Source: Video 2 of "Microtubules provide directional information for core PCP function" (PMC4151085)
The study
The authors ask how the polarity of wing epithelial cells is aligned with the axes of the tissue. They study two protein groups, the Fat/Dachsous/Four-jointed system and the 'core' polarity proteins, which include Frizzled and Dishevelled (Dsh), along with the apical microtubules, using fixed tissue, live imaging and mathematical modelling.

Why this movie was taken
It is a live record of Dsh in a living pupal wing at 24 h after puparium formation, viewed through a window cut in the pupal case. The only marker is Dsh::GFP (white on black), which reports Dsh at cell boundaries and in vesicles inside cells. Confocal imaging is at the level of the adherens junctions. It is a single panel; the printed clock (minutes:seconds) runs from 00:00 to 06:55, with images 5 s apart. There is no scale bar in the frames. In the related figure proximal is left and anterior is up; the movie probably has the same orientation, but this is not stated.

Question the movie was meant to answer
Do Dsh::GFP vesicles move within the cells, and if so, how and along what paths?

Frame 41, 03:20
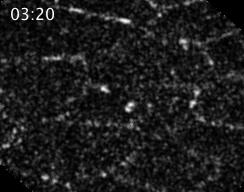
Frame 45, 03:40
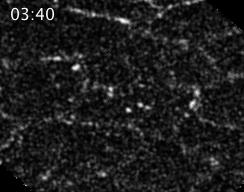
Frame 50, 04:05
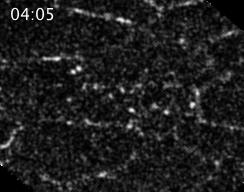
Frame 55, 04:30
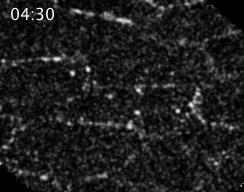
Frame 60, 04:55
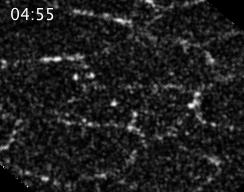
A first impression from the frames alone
Two successive vesicle pairs bunch at about the same spot, which may be a fixed halt or branch point. Seen: the first pair creeps distally and lines up crosswise at about 03:40. One unit then runs straight along the lateral boundary, while the other stays at that distance along the cell for about a minute. About three minutes later the second pair takes much the same route. Its front vesicle slows and almost stops from about 06:25 at nearly the same place, and the rear one swings to its side by 06:55. The notes report route reuse, but not that the stop itself recurs. Inference: a lasting local structure, such as a microtubule end or crossing, or an anchoring site, halts vesicles there and lets them be sorted onto different routes. Only two pairs are seen and the second ends with the movie, so coincidence is possible.

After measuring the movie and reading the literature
Vesicle lanes narrow, then fan out
In one fly wing cell, two successive groups of Dishevelled-carrying vesicles (6 of the 8 tracked spots or bunches) passed or reached the same narrow stretch, but only one vesicle stopped at the proposed point, just before the movie ended, so a fixed halting place is not shown.

The decisive tests, stop positions mapped over many cells and Dsh imaged with a microtubule label, cannot be run on these files. The test that could be run, whether the two stops coincide, came out against the claim.

The movie follows Dsh::GFP vesicles in one pupal wing cell. The reader proposed that two successive pairs stop at one place, implying a fixed halt or branch point. I tracked eight vesicles or bunches and corrected a drift of about 4.5 pixels, mostly in y.

The events described are real. The first pair is crosswise at frame 45; one member then runs along the lateral boundary and the other stays at that distance along the cell for about 70 seconds. Later the front member of the second pair slows from 1.7 to 0.2 pixels per frame and the rear one swings to its side.

The stop does not repeat at one point. The two waiting places are 8.7 pixels apart, about 0.5 micrometre and one and a half spot widths. Only one of eight tracks halts at the proposed point, for about 30 seconds, and it was moving again in the last image. Two vesicles crossed the stretch at 2 to 3 pixels per frame. Chance tests are mixed. A halt placed at random on the second vesicle's own track falls this close to the first stay in only 2.8% of draws, which favours a local cause. But the pair was chosen afterwards, the track ends there, and a match with any slow site along the axis is expected 18-25% of the time.

The geometry holds better, within limits. Five of eight tracks, from two independent groups, pass within 4.5 pixels of one point, then leave by three lanes. Without one bypassing vesicle the lanes narrow there to about 8 pixels, from 10-17 before and 14-20 just after; with it the narrowing disappears. A second slow place shared by two vesicles, which I first favoured, is expected by chance 7-16% of the time and is dropped.

Shared microtubule lanes are the likeliest cause, but that is inference: no microtubule label is present. Videos 3 and 4 contain no comparable pairs.

The paper already states that vesicles follow similar paths and appear to split and fuse repeatedly at specific sites, and its Figure 4A' overlay shows the narrowing. Figure 4-figure supplement 1 and Figure 2 add no dwell data. Pausing at microtubule crossings and ends is known in other cells. What remains new is a few measured slow positions in one cell.

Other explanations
1. A lasting local halt (microtubule end, crossing or anchor). For: E stays and F slows 8.7 px apart; randomising F's stop along its own track puts it that near E's stay in 2.8% of draws. That test favours this rival, but F's track ends there, the pair was picked after looking, and it tests nearness, not the same site. Against: 1.5 spot widths apart; B1 and C do not pause; A bypasses; F's stop is censored. About 20%.
2. Coincidence of frequent slowing. 8 slow episodes on 5 of 8 tracks at a 0.5 px/frame cut-off (3 at 0.35, 8 at 0.7). A random position along the cell falls within 2 px of E's stay 3.5-4.6% of the time, and of any other slow site 18-25%. About 15%.
3. Vesicle-vesicle interaction: F slows as G catches up (12.6 to 6.9 px). One event; cause untested. About 5%.
Artefact: measured drift is small and mainly in y and does not explain the slowing. Focus was not measured.

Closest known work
Nearest: PMC4151085 (opened), the source paper. Same movie, shared paths and repeated scission/fusion sites. Left as new: only measured positions and times of slowing in this one cell, which do not establish a halt.
PMC5482975 (opened): endolysosomes pause, pass or switch at microtubule intersections, seen with microtubules labelled. Pauses about 6 s, against 30-70 s here.
PMC7873188 (opened): C. elegans synaptic vesicle precursors pause at fixed axonal places inferred to be microtubule ends, requiring at least 5 pauses and 10 passes per site; here 1 pause.
PMC4810745 (opened): Dsh::GFP vesicle direction and counts in distal wing and abdomen; passages read give no stop sites.

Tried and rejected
Drift as the cause of a matched stop. Equating the two stops: rejected at 8.7 px. A brake on all passing vesicles: rejected, B1 and C cross at 2.2-2.8 px/frame. My first report's 'better supported' second slow place is withdrawn: 7-16% by chance. A neck common to all tracks: rejected, A bypasses it. Repeat in Videos 3 and 4: no comparable pairs. The first registration attempt failed on a software option, redone in a check. A count of persistent spots mixes junctions with vesicles and was not used. Not run because the data are absent: dwell maps over many cells, and Dsh with a microtubule or plus-end label.

